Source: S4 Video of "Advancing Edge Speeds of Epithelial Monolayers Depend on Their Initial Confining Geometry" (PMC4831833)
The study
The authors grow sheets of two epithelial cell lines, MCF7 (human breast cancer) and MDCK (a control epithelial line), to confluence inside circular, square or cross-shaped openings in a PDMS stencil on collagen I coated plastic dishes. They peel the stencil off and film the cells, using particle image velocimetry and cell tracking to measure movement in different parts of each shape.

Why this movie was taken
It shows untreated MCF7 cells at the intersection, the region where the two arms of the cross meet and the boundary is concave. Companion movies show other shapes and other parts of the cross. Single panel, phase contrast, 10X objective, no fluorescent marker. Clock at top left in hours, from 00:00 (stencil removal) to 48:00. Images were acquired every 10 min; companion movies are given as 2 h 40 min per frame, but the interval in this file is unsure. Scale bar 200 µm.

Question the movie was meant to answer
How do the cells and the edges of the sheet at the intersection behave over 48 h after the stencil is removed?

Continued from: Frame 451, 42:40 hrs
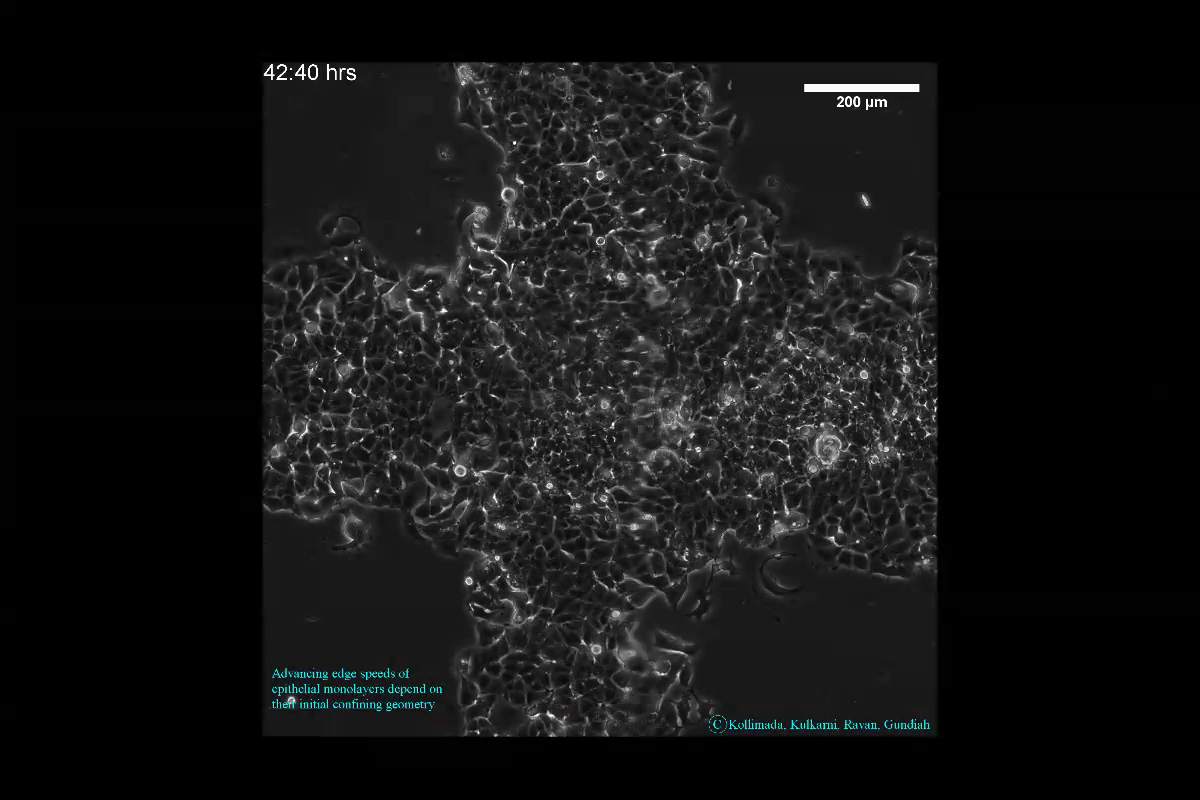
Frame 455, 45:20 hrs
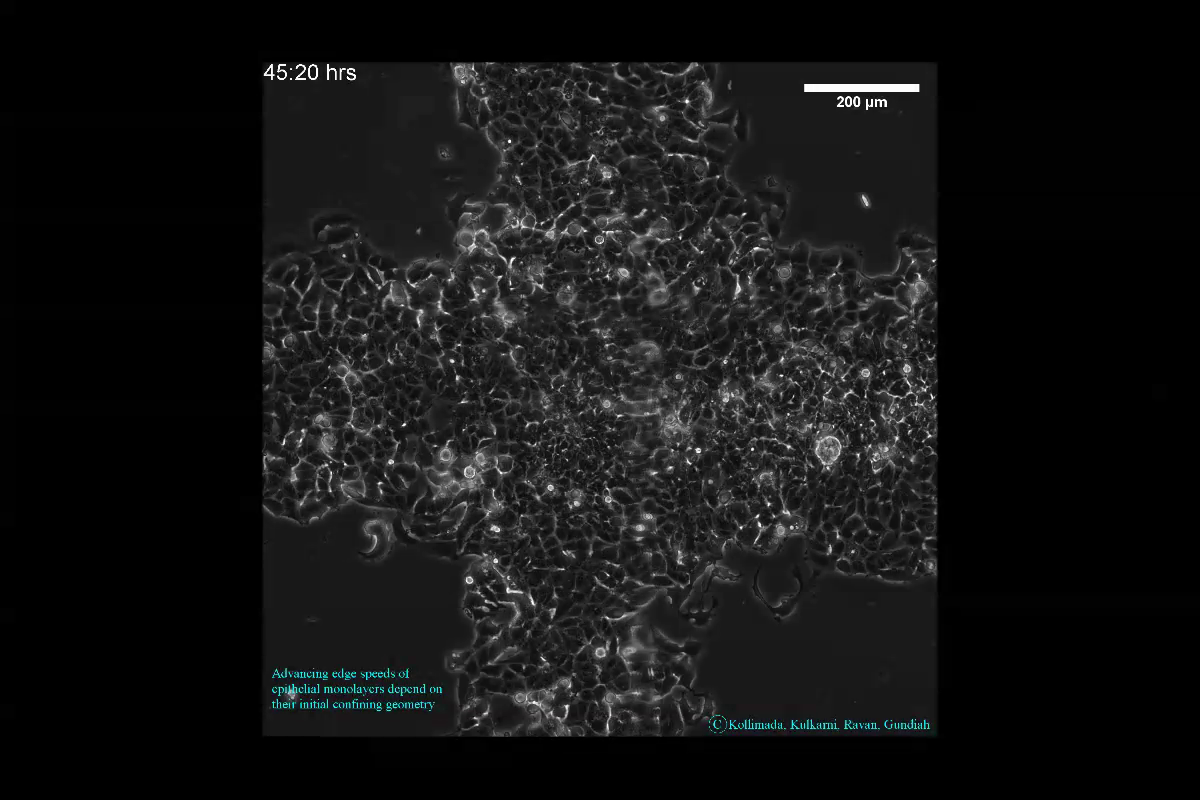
The sheet is filling in its margin more than it is widening, and rounded cells are becoming common inside it. In the upper-left angle, cells occupy much of the pocket between the curled process and the upper arm, replacing it with a broader, flat margin and two rounded cells. Crawling from both flanks probably did this, though edge tension could contribute. The upper-right angle gains only about 10 µm, and the dip in the right arm's upper border persists, so filling remains local.

Near the lower-left corner, one round cell becomes several rounded, blurred bodies, which suggests cells rising or piling up, through division, extrusion or crowding. In the left arm, one round cell is followed by a touching pair in the same place: a plausible division, but unproven at this interval. The right arm's clump has rounded up into a compact ball, as cohesive overlying cells might.

The crescent beneath the right arm is now a loop whose ends reach the margin, favouring a tethered, spreading cell over the detached one I suggested.

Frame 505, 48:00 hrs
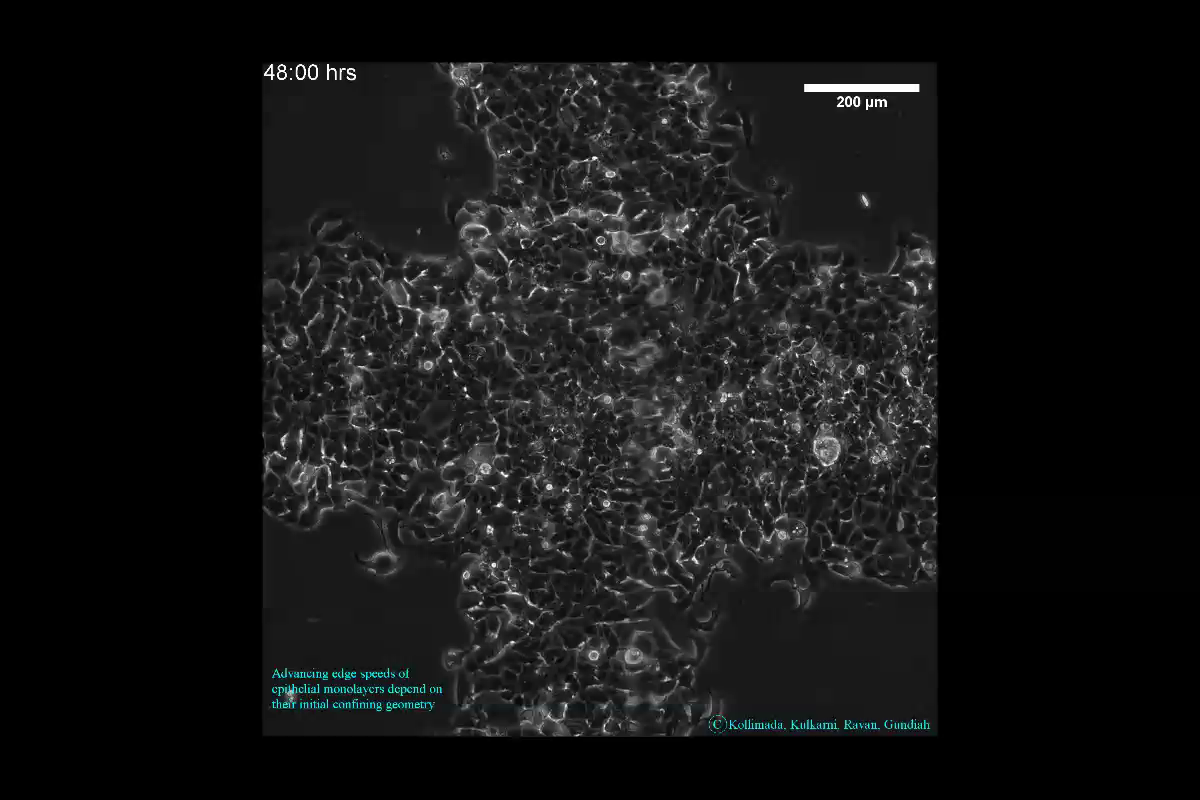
The sheet ends the 48 h still cohesive and spreading slowly, with its inner corners still recognisable. Right-arm border cells advance their lower margin by only about 10 µm, while the upper arm ends at roughly 430 µm, more than three times its starting width, and the dip in the right arm's upper border persists. Concavity alone therefore did not ensure filling.

Beneath the left arm, the hooked cell or small cluster becomes a rounded body with flat flanks, farther out and joined to the margin by a thin strand. It probably crawls away while junctions or a retracting tail still hold it. Beneath the right arm, the loop collapses into a compact crescent as its wide contact narrows, so the tethered process may be retracting or rounding up.

Rounded cells near the lower-left corner become fewer, and the touching pair in the left arm is gone; respreading after division or loss would both fit. The right arm's clump persists as a compact ball in nearly the same place, so the cells in it neither spread nor leave.

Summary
MCF7 cells stay coupled, probably through E-cadherin junctions, while border cells grip and crawl over collagen. The visible sheet roughly doubled in area, yet its interior mesh of cells grew no coarser after 02:40. Division therefore probably supplied much of the new area and flattening less, though I could confirm no single division.

From 00:00 to 02:40 the crowded sheet mostly settled: thick bright seams thinned and edges barely moved. By 08:00 most borders were creeping outward, and by 16:00 lobes had formed and the upper arm's edges were gaining 3–5 µm/h.

Spreading continued to 29:20, then slowed in the upper arm. Its width went from about 125 µm to 220 µm (16:00), 335 µm (29:20), 395 µm (42:40) and 430 µm (48:00), which is more than threefold. The sheet never tore, although a few border cells became thinly tethered. The core stayed densely packed and many border cells broadened, so the sheet ended wider, still cross-shaped and unevenly crowded.

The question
Partly answered. The sheet advanced cohesively from all four corners, but unevenly. Between 00:00 and 48:00 the corners moved roughly 200–300 µm diagonally, while nearby straight edges moved about 110–200 µm. Two perpendicular edges moving equally would carry a corner 1.4 times as far, so most of this lead is geometric. Extra filling is plausible at the upper right late on and at the lower left early (16:00). The lower right pushed out a lobe instead (29:20). A notch beneath the left arm stalled from 16:00 until 34:40 and then filled by 40:00, while a dip in the right arm's upper border never filled. In MDCK gaps, concave edges advance fastest and carry thick actomyosin cables (PMC4510701), but here concavity alone did not set local speed. One unlabelled movie cannot separate crawling, edge tension and crowding, or compare shapes.

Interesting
1. Small cells persist in the core beside broad border cells (42:40, 48:00), and the interior is no coarser although the sheet has doubled. Division may replenish the core, or border traction may reach inward poorly. The pattern is fairly certain, the cause is not. Tests: EdU labelling, mitomycin C, traction and monolayer stress microscopy.

2. Some border cells curl outward on narrow connections, as beneath the right arm (21:20 to 48:00) and the left arm (42:40, 48:00). They may be leaders whose crawling outpaces their followers, or cells starting to detach. I am moderately sure of the tethering, less of continuous identity. Tests: faster imaging with labelled E-cadherin and actin, then E-cadherin blockade.

3. A clump in the right arm, visible by 08:00, stays almost in place and becomes a compact ball by 48:00. This could be multilayering, extrusion or dying cells. Persistence is clear, composition unknown. The blurred shapes beside the junction are not evidence of the same thing, because they lie in a strip that stays fixed while cells move. Tests: confocal sections with nuclear, cleaved PARP (MCF7 lacks caspase-3) and Ki67 labels.

